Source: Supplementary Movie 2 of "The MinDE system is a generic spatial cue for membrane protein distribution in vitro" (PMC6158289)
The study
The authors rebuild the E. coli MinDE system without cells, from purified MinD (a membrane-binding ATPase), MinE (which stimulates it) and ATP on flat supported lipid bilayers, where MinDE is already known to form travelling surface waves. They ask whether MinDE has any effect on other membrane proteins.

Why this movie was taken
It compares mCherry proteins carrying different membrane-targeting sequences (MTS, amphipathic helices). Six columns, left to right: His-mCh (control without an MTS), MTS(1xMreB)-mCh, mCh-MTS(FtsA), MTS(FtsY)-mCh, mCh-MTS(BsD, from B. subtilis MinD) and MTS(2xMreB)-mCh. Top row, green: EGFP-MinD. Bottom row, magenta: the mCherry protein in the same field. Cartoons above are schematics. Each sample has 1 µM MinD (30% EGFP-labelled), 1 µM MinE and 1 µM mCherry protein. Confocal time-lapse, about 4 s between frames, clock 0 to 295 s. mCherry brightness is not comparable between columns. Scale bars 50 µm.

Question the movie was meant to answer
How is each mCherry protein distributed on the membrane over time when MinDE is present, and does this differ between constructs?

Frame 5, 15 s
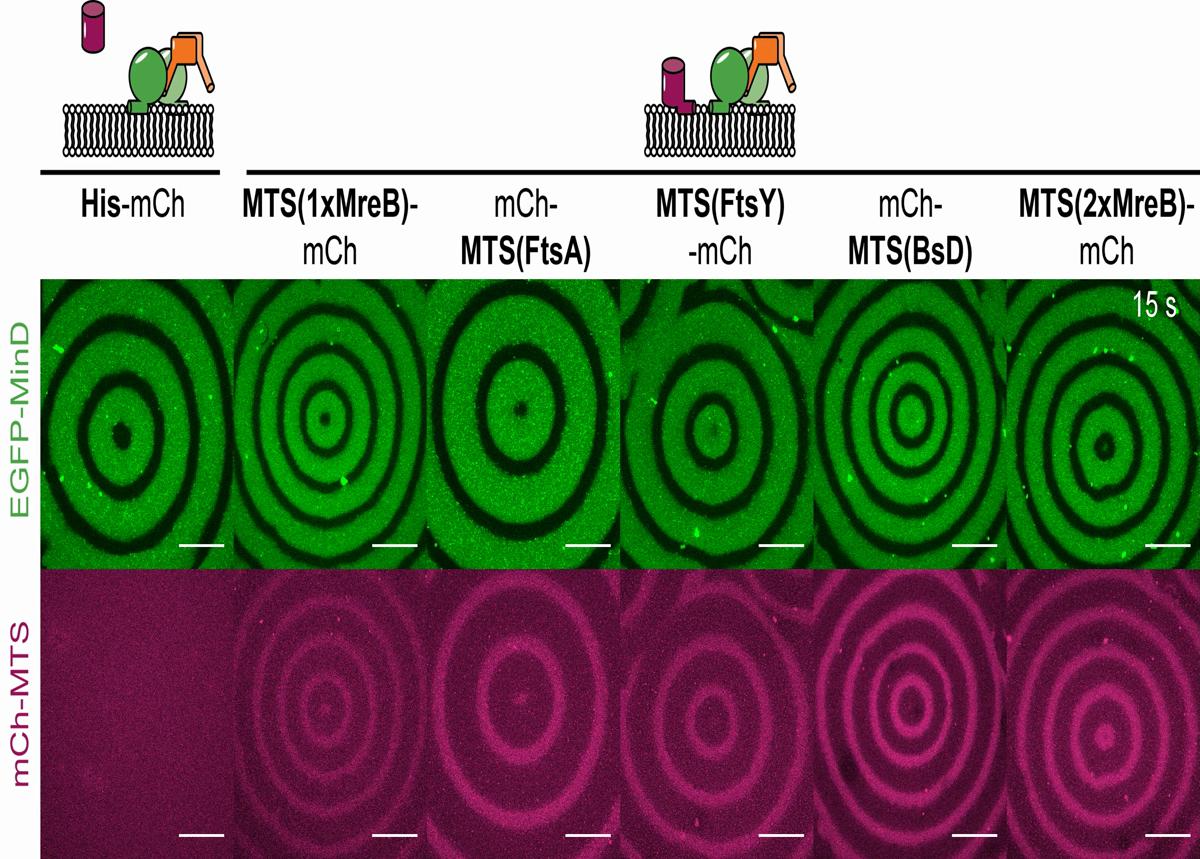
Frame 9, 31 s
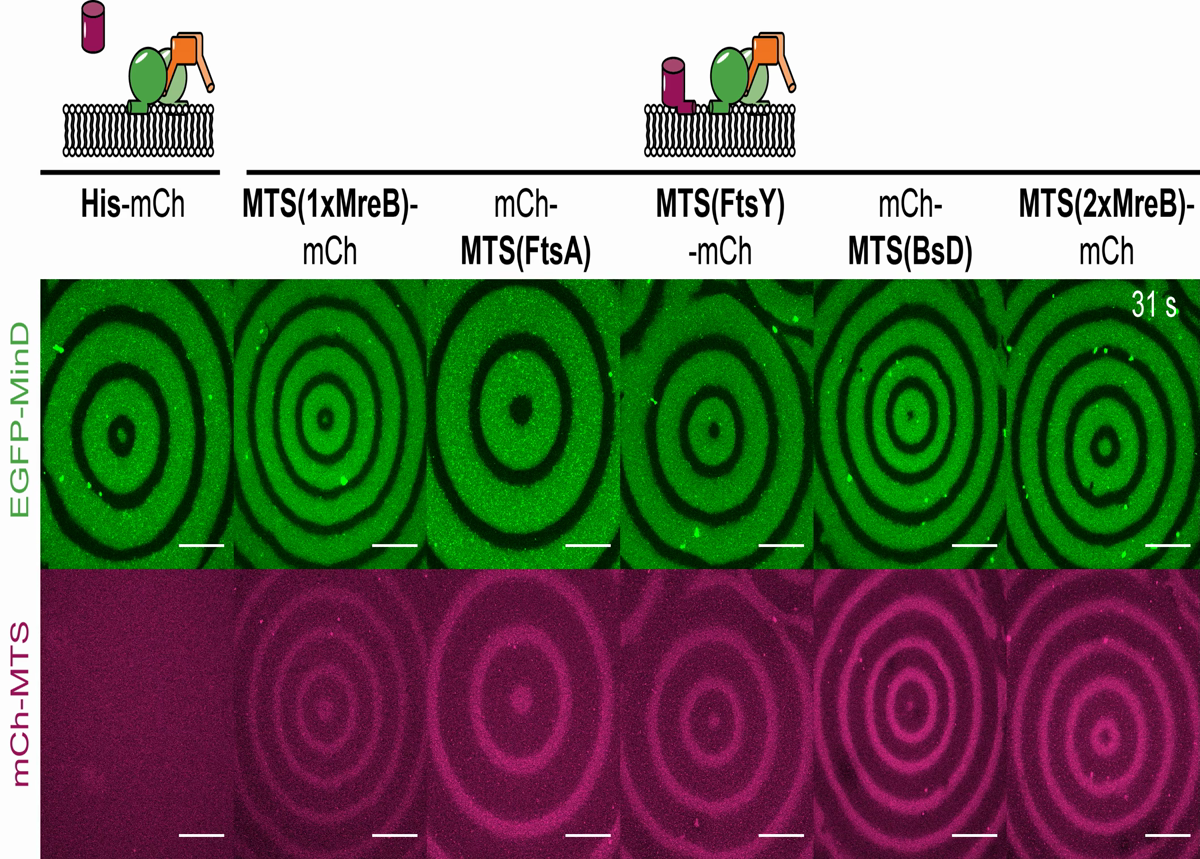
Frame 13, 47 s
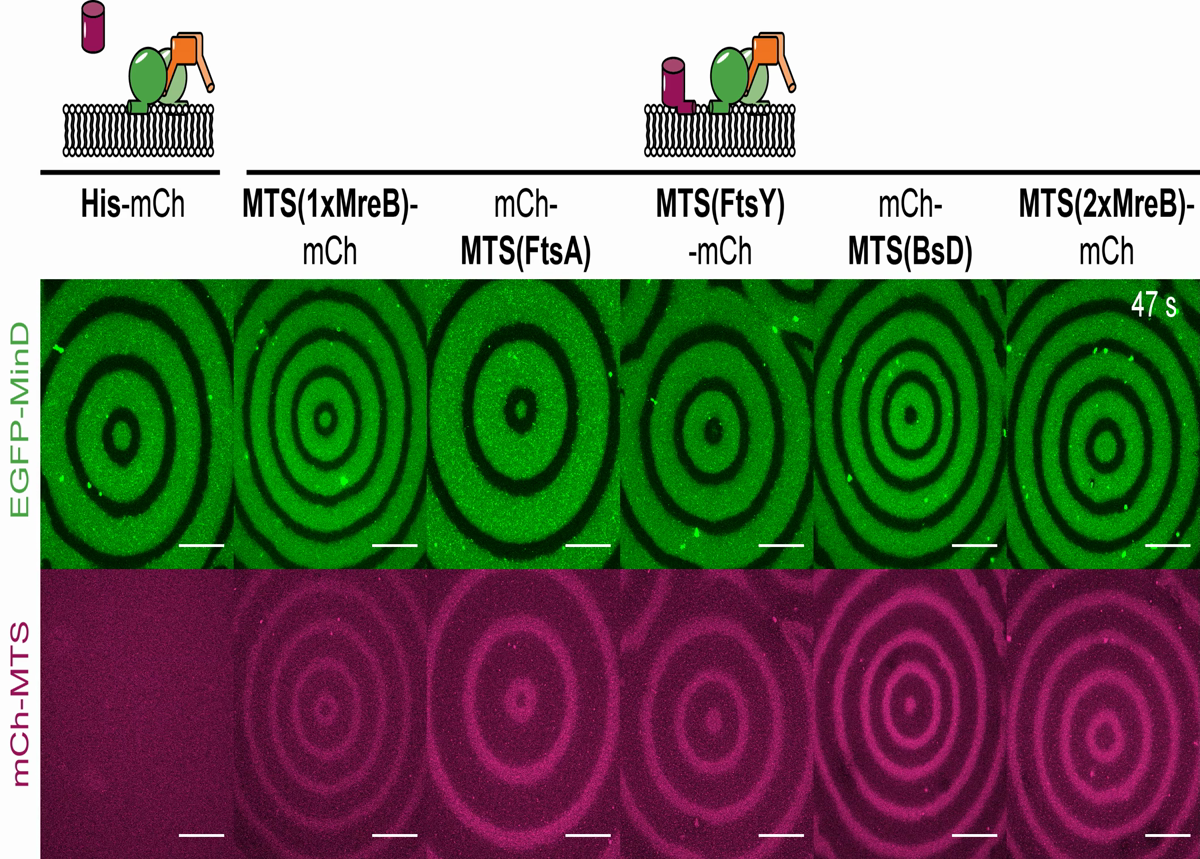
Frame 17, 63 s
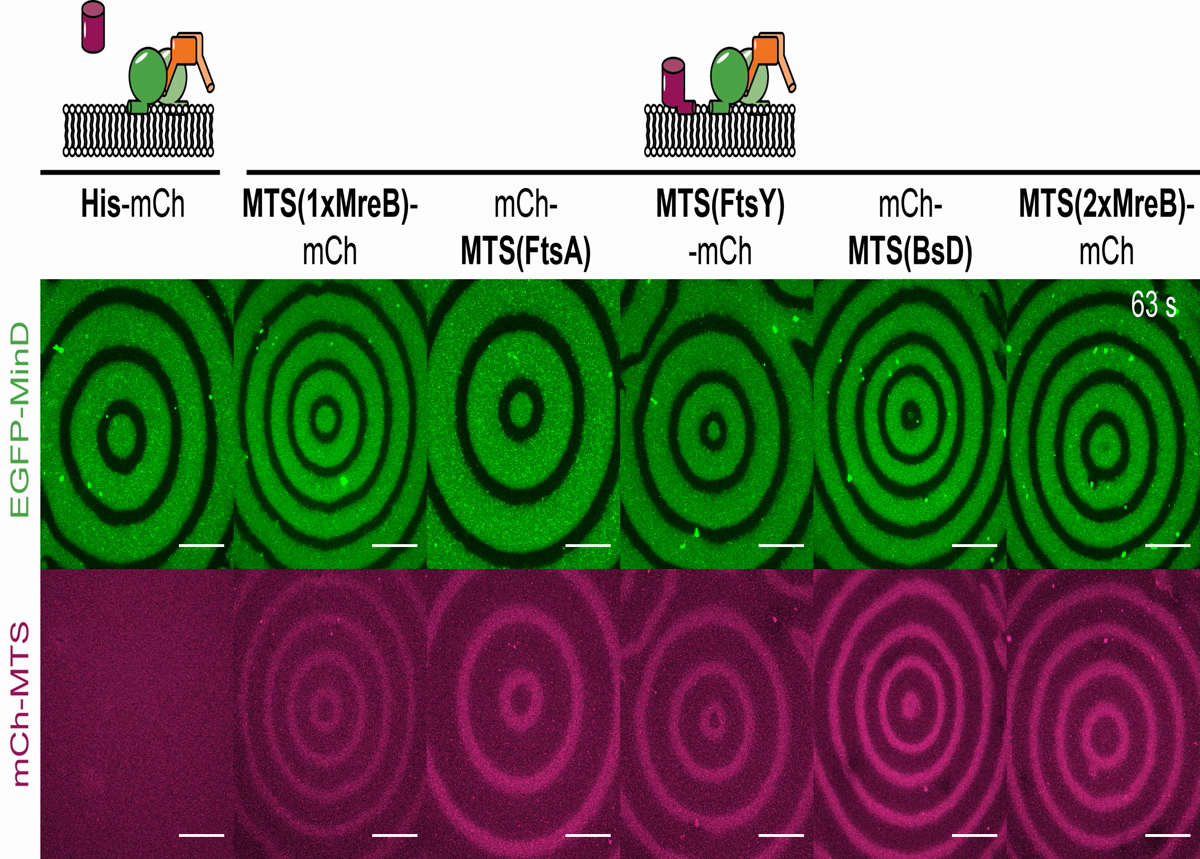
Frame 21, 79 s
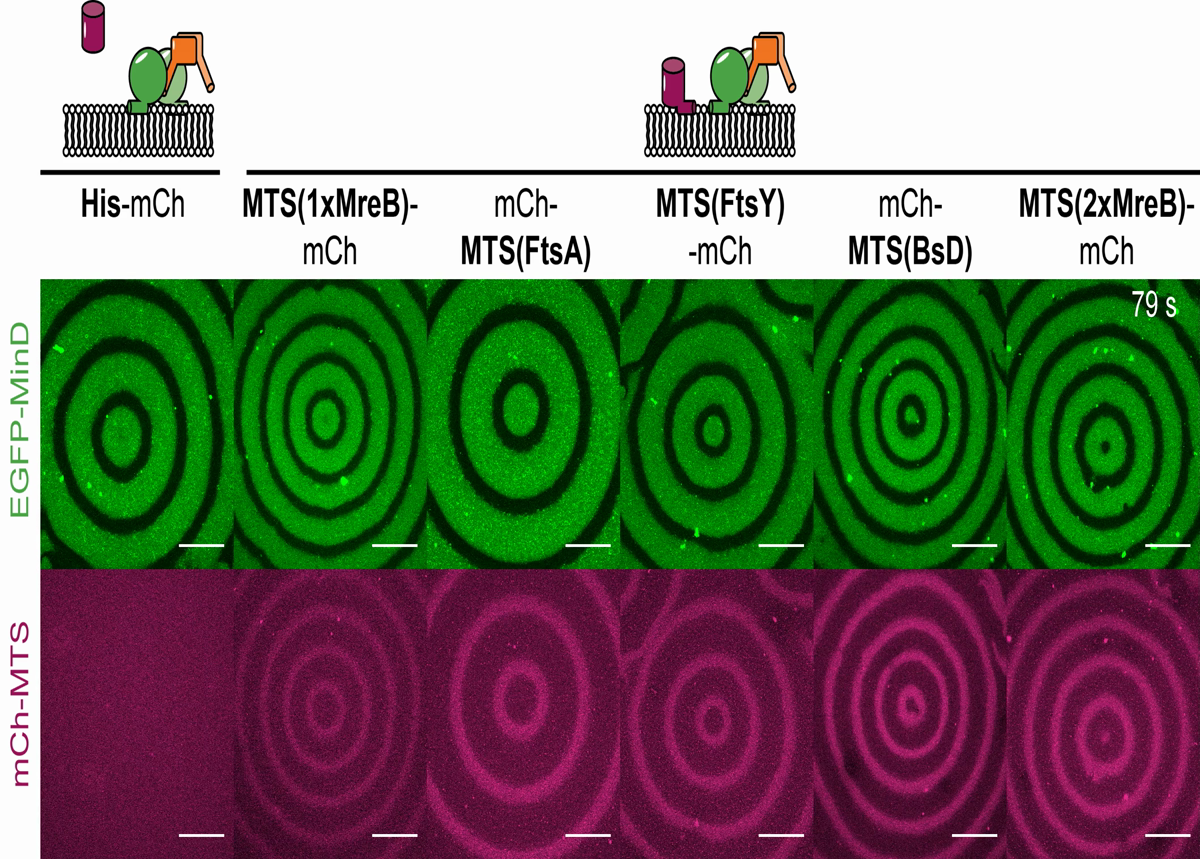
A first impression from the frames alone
Helix proteins trail MinD by about one frame, both when it leaves and when it returns. The frames show central mCherry appearing just after MinD clears and hollowing about one frame (roughly 4 s) after MinD returns. In FtsA, MinD is a speck at 247 s, mCherry dims at 251 s and is hollow at 255 s; the 40-47 s and 147-151 s events follow the same order. Pure instantaneous competition for space would give a mirror image with no lag. Inference: the lag may reflect helix unbinding and rebinding times, lingering MinE that slows refilling, or protein briefly pushed ahead of the front. If helix unbinding sets it, weak 1xMreB should lag less than 2xMreB or BsD. Sequential channel recording could produce part of the offset.

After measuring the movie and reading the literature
Helix-protein lag: partly scan order, partly real
In this movie the membrane-helix proteins seem to trail the MinD wave by about 4 seconds, but drifting specks seen in both colours show that the magenta picture was taken about 1.7 seconds before the green one, so the true delay is probably only about 2 seconds, and what causes it is untested.

First, what could not be done: no simultaneous imaging, swapped channel order, labelled MinE or raw files were available, so the cause of any true lag is untested.

MinDE waves exclude helix-tagged mCherry from the membrane, and the first reader noticed the exclusion seems to run late. In the displayed movie it does. Across the whole field, inverted MinD matches mCherry best when mCherry is shifted by 3.5-4.3 s, about one frame, in 5 of 5 helix constructs and not in the helix-free control. The lag is longer when MinD leaves (3.4-4.7 s) than when it returns (2.4-3.5 s). Movie 3 and Movie 14 BsD show displayed lags of 2.5-3.3 s, but in Movie 3 the departure-arrival difference reverses in both measurable constructs.

A nearly equal one-frame lag in every sample is what sequential recording could produce, so I looked for a clock independent of the wave. A few specks carry both colours and drift. If the channels were simultaneous their images would coincide. Instead the magenta image lies behind the green along its path in 42 of 44 positions, by a median 0.42 frame, about 1.7 s. Reversing the comparison reverses the sign; green against itself gives +0.02 and -0.12 frame. The magenta picture is therefore older than its green partner, which makes mCherry appear to trail. The Methods say illumination alternated, not in which order or mode.

Subtracting leaves about 2-3 s on departure and 1-2 s on arrival. This is inference: specks gave the offset in the FtsY and 2xMreB columns and, with six points, FtsA; the 1xMreB and BsD columns are assumed alike. A residual is likely because the offset is under half of the displayed lag in Movie 2. It may be under 1 s in Movie 3 if the same offset held there. Finite binding and unbinding would predict some residual under the paper's own competition model. Ordering by helix strength is not seen, but with one field each, and 0.7 s between two BsD fields, that test is weak. Kinetic fits cannot choose.

The source calls the waves 'perfectly anticorrelated'. Its figures plot both channels, including over time in Supplementary Fig. 13, without naming a delay; Fig. 4 and Supplementary Figs 4-7 were not viewed. I found no published phase measurement for bystander helices. The useful outcome is a correction: roughly 40% of the apparent lag in Movie 2 is scan order, and the rest is modest and ordinary.

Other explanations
All sequential recording: against, offset is 0.42 frame and displayed lag 0.88-1.07 frame; 15%.
One-frame slip in movie assembly: against, specks give about half a frame; 3%.
Helix unbinding rate sets it, strong helices lagging more: not seen (1xMreB 4.15 s, 2xMreB 3.92 s), but a weak test: one field each, and the same BsD construct gives 3.99 s in Movie 2 and 3.28 s in Movie 14, as large a spread as between constructs; 15%.
Lingering unlabelled MinE lengthens departure: untested; weakened because Movie 3 shows no longer departure; 25% as a contributor.
mCherry pushed ahead of the front: not tested directly; aligned average profiles show no obvious pre-front bump; 10%.
EGFP bleed-through: against, His slope about 0; 2%.

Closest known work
Nearest opened: PMC6158289 (source): same anticorrelated waves and competition for sites; left as new is the measured lag and the channel offset that inflates it.
PMC5473585 (MinE MTS mutants on flat membranes; opened, word search only): concerns MinE ATPase stimulation, not a cargo lag.
Listing only, not opened: PMC3854456 (MinE membrane-binding model), PMC9262947 (Min waves patterning FtsA-anchored FtsZ), PMC8155659 (MinD membrane affinity).
Five searches found no phase-lag measurement of a bystander helix; this is a limited search of open papers.

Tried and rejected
Bleed-through (His slope about 0). Spatial misregistration. Whole-frame slip. Ordering by helix affinity: not seen, underpowered. Single-filter kinetic fit could not separate time constant from shift. Single-frame spots gave M signal at 0 and +1 frame, which first looked like magenta being late; path tracking gave the correct sign. A first attempt printed nothing. Automatic tracking gave no usable offset in Movies 3 or 14.

